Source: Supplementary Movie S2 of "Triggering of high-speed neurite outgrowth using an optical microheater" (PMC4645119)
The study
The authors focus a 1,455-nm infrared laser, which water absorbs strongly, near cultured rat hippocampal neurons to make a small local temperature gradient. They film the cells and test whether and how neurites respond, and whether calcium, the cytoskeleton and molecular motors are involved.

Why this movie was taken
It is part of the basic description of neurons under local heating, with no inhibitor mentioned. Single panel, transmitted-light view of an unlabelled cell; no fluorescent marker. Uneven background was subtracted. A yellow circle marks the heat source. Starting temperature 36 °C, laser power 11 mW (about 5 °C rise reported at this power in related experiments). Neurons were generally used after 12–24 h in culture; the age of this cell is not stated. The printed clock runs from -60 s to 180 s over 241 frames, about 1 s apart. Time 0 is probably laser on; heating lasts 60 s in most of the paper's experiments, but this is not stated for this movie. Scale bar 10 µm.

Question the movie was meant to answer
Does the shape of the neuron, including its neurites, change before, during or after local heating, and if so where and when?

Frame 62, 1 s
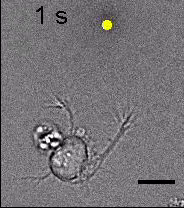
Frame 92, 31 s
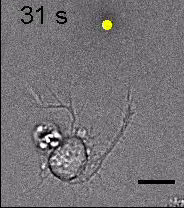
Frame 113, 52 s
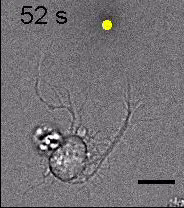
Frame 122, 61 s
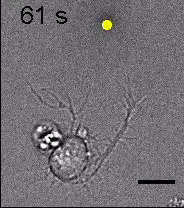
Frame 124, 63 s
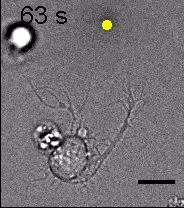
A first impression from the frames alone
The part that consolidates into shaft bends toward the heated side, although the filopodia fan out. Before heating the shaft runs obliquely and ends in a splay. By about 70-85 s the fork lies roughly 7 µm farther out. The added segment is nearly vertical, several tens of degrees closer to the source bearing than the old shaft. At the same time the fine prongs point in several directions, including away from the source. Inference: heat may bias which exploratory strand becomes shaft rather than where filopodia point. In growth cones generally, selective microtubule entry into one filopodium steers the shaft. This would partly change the earlier reading of promoted but unsteered outgrowth. The consolidated strand existed before heating, so chance orientation is a serious alternative.

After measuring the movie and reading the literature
Neurite thickened along a path laid before heating
In one neurite, the new upright stretch of shaft that looks steered towards the heat thickened along a fine strand already present in almost the same place a minute before the laser came on, and other neurites bent either way.

The tests that would settle this, moving the source around matched forks, an unheated fork over the same time, and a microtubule label, cannot be run on these files. What can be asked is whether the bend seen in this one neurite is evidence of steering. I think it is not.

The geometry is correct. The fork advanced 7.1 µm; the new segment stands at 76-82° where the old shaft ran at 52-59°, cutting the angle off the source from about 36° to about 22°. Drift was 0.7 px at most.

But a minute before the laser a fine strand already ran at 77-81° along that line, within 1.8 px (0.5 µm) of the later shaft. Rotating the later outline about the old fork, this direction won in 10 of 12 pre-heat windows. It did not win in the last two before laser-on, nor the first after, when other prongs were stronger; it won clearly from about 11 s. So the path was old, but which strand would win was still open when the laser came on. That lowers my confidence, and leaves room for a heat effect on the choice.

If heat chose, it did not choose by aim. At 15 s an 85° prong and a better-aimed 110° prong coexisted and the 85° one became shaft. The left neurite of the cell thickened a pre-existing strand 88-123° off the source. In Movie S3 the shaft turned from 64-73° to 108-114° off the source while fine prongs curved towards it. In Movie S6 two neurites of one cell bent towards the source, one in a zigzag, and a neurite of another cell turned from 53-62° to 102° off. Of five further neurites, two bent towards and three ran or turned away: no rule, and too few for statistics.

The paper shows this cell in Supplementary Fig. S1a as growing in the direction of the heat, with its arrowhead on the upright strand at -60 s. Its population bias, 75 of 116 tips towards heat against 59 and 59 before heating, concerns tips and is not contradicted. It also supplies the microtubule-entry model and shows fastest growth just after heating starts. Microtubule orientation predicting outgrowth is established.

My conclusion, about 70% likely and for this neurite only: it thickened along a path laid down before heating. Seen: path, timing, angles. Inferred: that heat caused the thickening, and that microtubules did it. The finding is real geometry with an ordinary explanation, and mostly in the paper.

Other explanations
1. Heat selects the strand that becomes shaft. For: winner settled within about 10 s of laser-on; 2 of 5 further neurites bend towards source. Against: path existed at -60 s; nearer-aimed prong at 15 s not taken; S3 and the left S2 neurite opposite. About 15%.
2. Weak attraction of new fine tips, as the paper claims. For: 75 v 41 count; S3 fine prongs curve towards source. Does not explain a bend already present. Compatible with my reading.
3. Mechanical settling under prong tension. For: the fork wandered up to 2.7 px before heating and returned to the same line. Untested; about 10%.
4. Drift, focus or tracing artefact. Drift 0.7 px at most; the kymograph and rotation test use no new tracing of the pre-heat frames. Under 5%.
5. Convection: the paper reports flow alone gave no extra growth; direction not tested by me.

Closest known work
PMC4645119 (source, opened) is nearest: same cell, growth towards source stated, microtubule entry under heating. Left as new: only the measured point that the bend predates heating, a qualification of one example.
PMC4485311 (review, opened at passages): microtubules run along filopodia and their orientation often predicted later outgrowth. Same idea of a strand becoming shaft; no heating.
PMC8714070 (opened at passages): branch precursor type predicts persistence in mouse hippocampal neurons; hours, no heat.
PMC6225807 and PMC11082174: not opened, seen only as search openings.
Four searches (24-27) showed nothing on heat choosing the strand that consolidates; four searches cannot establish absence.

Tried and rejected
Free tracing to the furthest tip wandered into noise; replaced by fixed end points, kymograph and rotation test. My earlier statement that the strand was strongest throughout the pre-heat minute is withdrawn: 10 of 12 windows. S10: tubulin enters several prongs, no single shaft. S7: filopodia on round cells. S8: forks both ways, not scored. The polar detector missed a prong visible by eye at 85 s. Not possible from these files: moved source, matched unheated fork, EB3 with actin, population statistics.

